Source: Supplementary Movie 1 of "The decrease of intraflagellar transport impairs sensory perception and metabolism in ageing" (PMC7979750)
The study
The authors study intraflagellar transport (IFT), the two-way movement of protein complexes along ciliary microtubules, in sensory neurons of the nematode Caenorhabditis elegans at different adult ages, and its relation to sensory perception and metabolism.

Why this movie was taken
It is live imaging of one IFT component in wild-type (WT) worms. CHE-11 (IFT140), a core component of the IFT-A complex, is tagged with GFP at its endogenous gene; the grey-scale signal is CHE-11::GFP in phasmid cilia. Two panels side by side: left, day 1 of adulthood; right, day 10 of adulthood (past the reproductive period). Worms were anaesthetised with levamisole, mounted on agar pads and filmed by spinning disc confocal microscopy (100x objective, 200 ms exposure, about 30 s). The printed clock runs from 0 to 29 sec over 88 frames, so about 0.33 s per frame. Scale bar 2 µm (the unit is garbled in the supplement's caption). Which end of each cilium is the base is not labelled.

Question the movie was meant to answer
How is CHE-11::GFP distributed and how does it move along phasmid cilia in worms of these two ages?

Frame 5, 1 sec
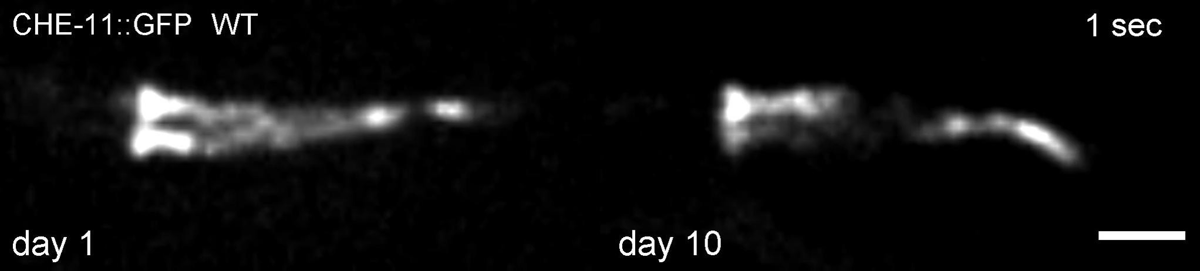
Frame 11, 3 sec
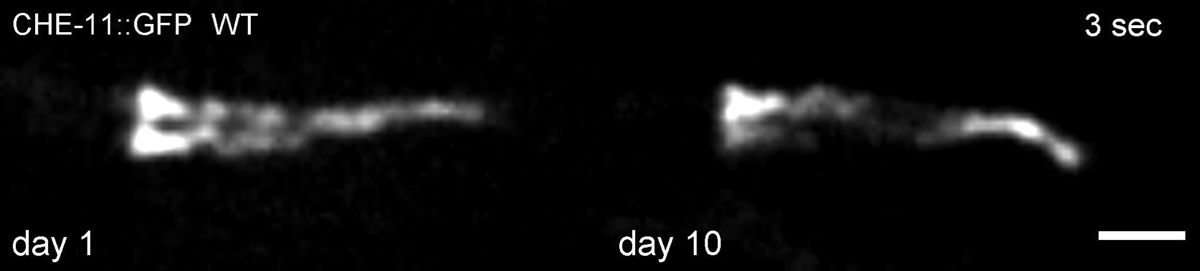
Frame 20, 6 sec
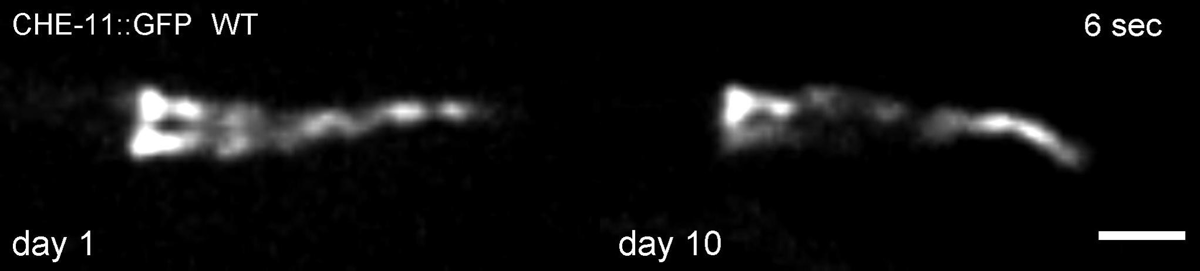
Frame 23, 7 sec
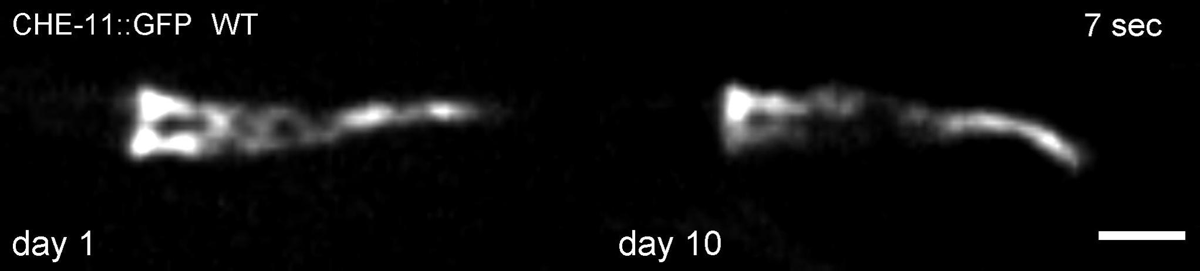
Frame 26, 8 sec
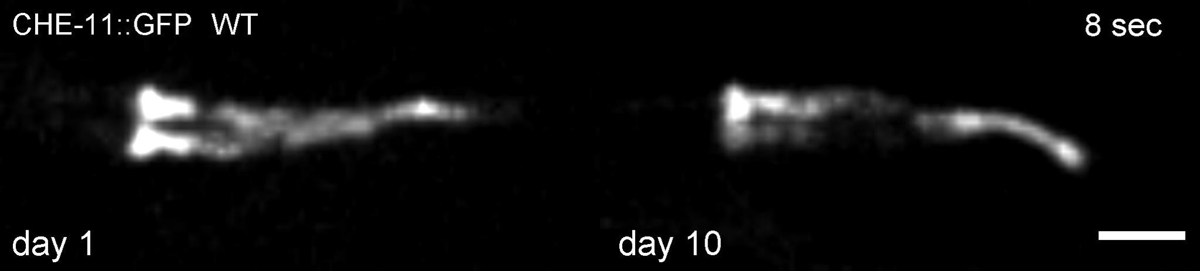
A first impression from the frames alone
IFT-A slips slowly toward the base and the strand divides into opposed parts. Frames: the strand's brightest part slips nearly 2 µm baseward between about 1 and 9 sec, at roughly 0.2-0.4 µm/s. Near 6 sec a second part separates and heads for the tip. Established: retrograde trains are reported at about 1.7 µm/s (PMC5331336), so this is several times slower. Inference: this could be impaired or weakly engaged dynein-2, a tug-of-war with OSM-3 still attached, or an IFT-A cluster moving with dense opposing traffic. Opposed movement is hard to explain by stage drift. Faint arrivals adding signal at the inner edge could still mimic part of the slip.

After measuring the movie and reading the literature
Slow old-age trains cross; nothing splits
In one slow-transport cilium of an old worm, a bright batch of transport protein creeps back from the tip at about 0.2 µm/s, and the apparent split of the strand is best read as a separate outgoing batch passing through it.

Intraflagellar transport carries protein trains out to the ciliary tip and back. In the day-10 panel the first reader saw the bright outer strand slip toward the base and then divide into parts going opposite ways.

What cannot be tested comes first. This is one event in one cilium, no motor is imaged, two phasmid cilia may overlap in the strand, and no other movie shows wild type at day 10. Cause is therefore open.

The movement is real. The brightest part moves from 7.4 to 5.65 µm from the base in frames 1-28: 1.8 µm in 9 s, about 0.2 µm/s. Base and tip edge stay still. Signal near the closed tip falls while signal just inside it rises. The track's score, 1.54, exceeds outward-only simulations (maximum 1.14), time-shuffled data (1.08) and all six other panels (0.81), but the event does not recur in frames 29-88. Saturation and an arriving train make the stepwise look untrustworthy.

The division is better read as a crossing. An outgoing track is visible at 4.9 µm in frame 1, reaches 6.3 µm by frame 12 and merges with the blob; an outgoing peak emerges on the far side from frame 19 and reaches 8.2 µm. On frames left out of the fit, a crossing model beat a splitting model in 6 of 6 comparisons. Against this, a straight extrapolation of the incoming track lags the outgoing peak by 0.4-0.7 µm, so the train must speed up or be replaced.

The slowness is not special to return transport. Outgoing trains in this cilium move at 0.3-0.4 µm/s, against 1.0-1.1 in the day-1 panel, which weakens a dynein-specific fault. In younger worms motor ratio does not set train direction. Distal return below outward speed is a curiosity resting on one bright event.

The source paper already contains the core. It reports that both velocities fall with age and vary greatly between old worms, plots day-10 CHE-11 worm means near 0.25-0.5 µm/s among faster ones, and shows return tracks I read by eye at 0.2-0.4 µm/s in Figs 1d and 3a. Its population means are faster, about 1.0 µm/s, so this cilium is at the slow end. daf-2 mutants stay fast. The crossing and the distal speed order are not discussed. The first reader compared with 1.7 µm/s in healthy young animals; beside the paper's own slow old worms this cilium is ordinary.

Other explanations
1. The strand truly divides, one part reversing. For: appearance; outbound peak brighter than inbound; imperfect extrapolation. Against: outward track exists first; split model worse on held-out frames 6 of 6. About 15%.
2. Dynein-2-specific impairment, or tug-of-war with OSM-3, as a contributor. For: distal return (0.2) is slower than outward (0.3), reversing the usual order. Against: outward traffic is about three-fold slow too; PMC5331336 finds train direction is not set by motor ratio in young worms. No motor imaged, so untested. About 10-15%; it can coexist with crossing.
3. Faint arrivals mimic the slip. For: an arriving train joins the inner edge at frames 12-14 and causes the jump from 7.05 to 6.62 µm. Against: branch continues to 5.65 µm; distal mass falls; outward-only simulations fail. About 7% for the whole slip; likely for its stepwise look.
4. Drift, focus or display artefact. Drift excluded; local focus change at the curved tip not fully excluded. About 3%.
5. Two overlaid cilia each carrying one of the bright trains: compatible with the best explanation, not resolvable.

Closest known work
Nearest: PMC7979750 (source, opened): same protein, cilia and age; reports slowing in both directions and plots slow day-10 return tracks. Left over: only the description of this one crossing and the distal speed order in one cilium.
PMC5331336 (opened): phasmid cilia, XBX-1; return trains about 1.7 µm/s, single-motor pauses (mean 0.71 s, longest 1 s) and reversals along the cilium; direction not modulated by motor ratio. Differs: younger, much faster; no slow creeping IFT-A.
PMC3112216 (opened): return speeds 1.1-1.35 µm/s for dynein light chains; cilia filled with IFT in dynein mutants. Differs: mutants, not aged wild type.
PMC5131903 (opened in passages): ageing IFT mutants, motor speeds at 7 days; no slow IFT-A return in the passages read.
PMC12633222 (opened in passages, preprint): day-4 phasmid IFT, component-specific speed changes; not this.
PMC5662288 (abstract only, Chlamydomonas): trains split and remix at the tip; differs in place and organism.

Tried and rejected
Drift of base and tip edge: none. Outward-only simulations, with an assumed pulse shape, do not reach the slip score, but the broad correlation at -0.2 µm/s is weak evidence: outward-only runs reached 0.35 and runs with normal-order return (0.7) reached 0.43, against 0.38-0.41 observed. Automatic ridge tracking jumped onto the outward branch after frame 19; its whole-track slope (+0.07) was discarded and branch peaks read instead. Fourier-filtered kymographs smear lines through crossings and were not used as proof. Search for recurrence in frames 29-88: score 0.65 at -0.2 and 0.87 at -0.25, no better than the shuffles. Following the return peak after 9 s: not reliable. Match between this movie and Figs 1d/3a: not established. Literature search on energy or temperature effects: nothing usable.

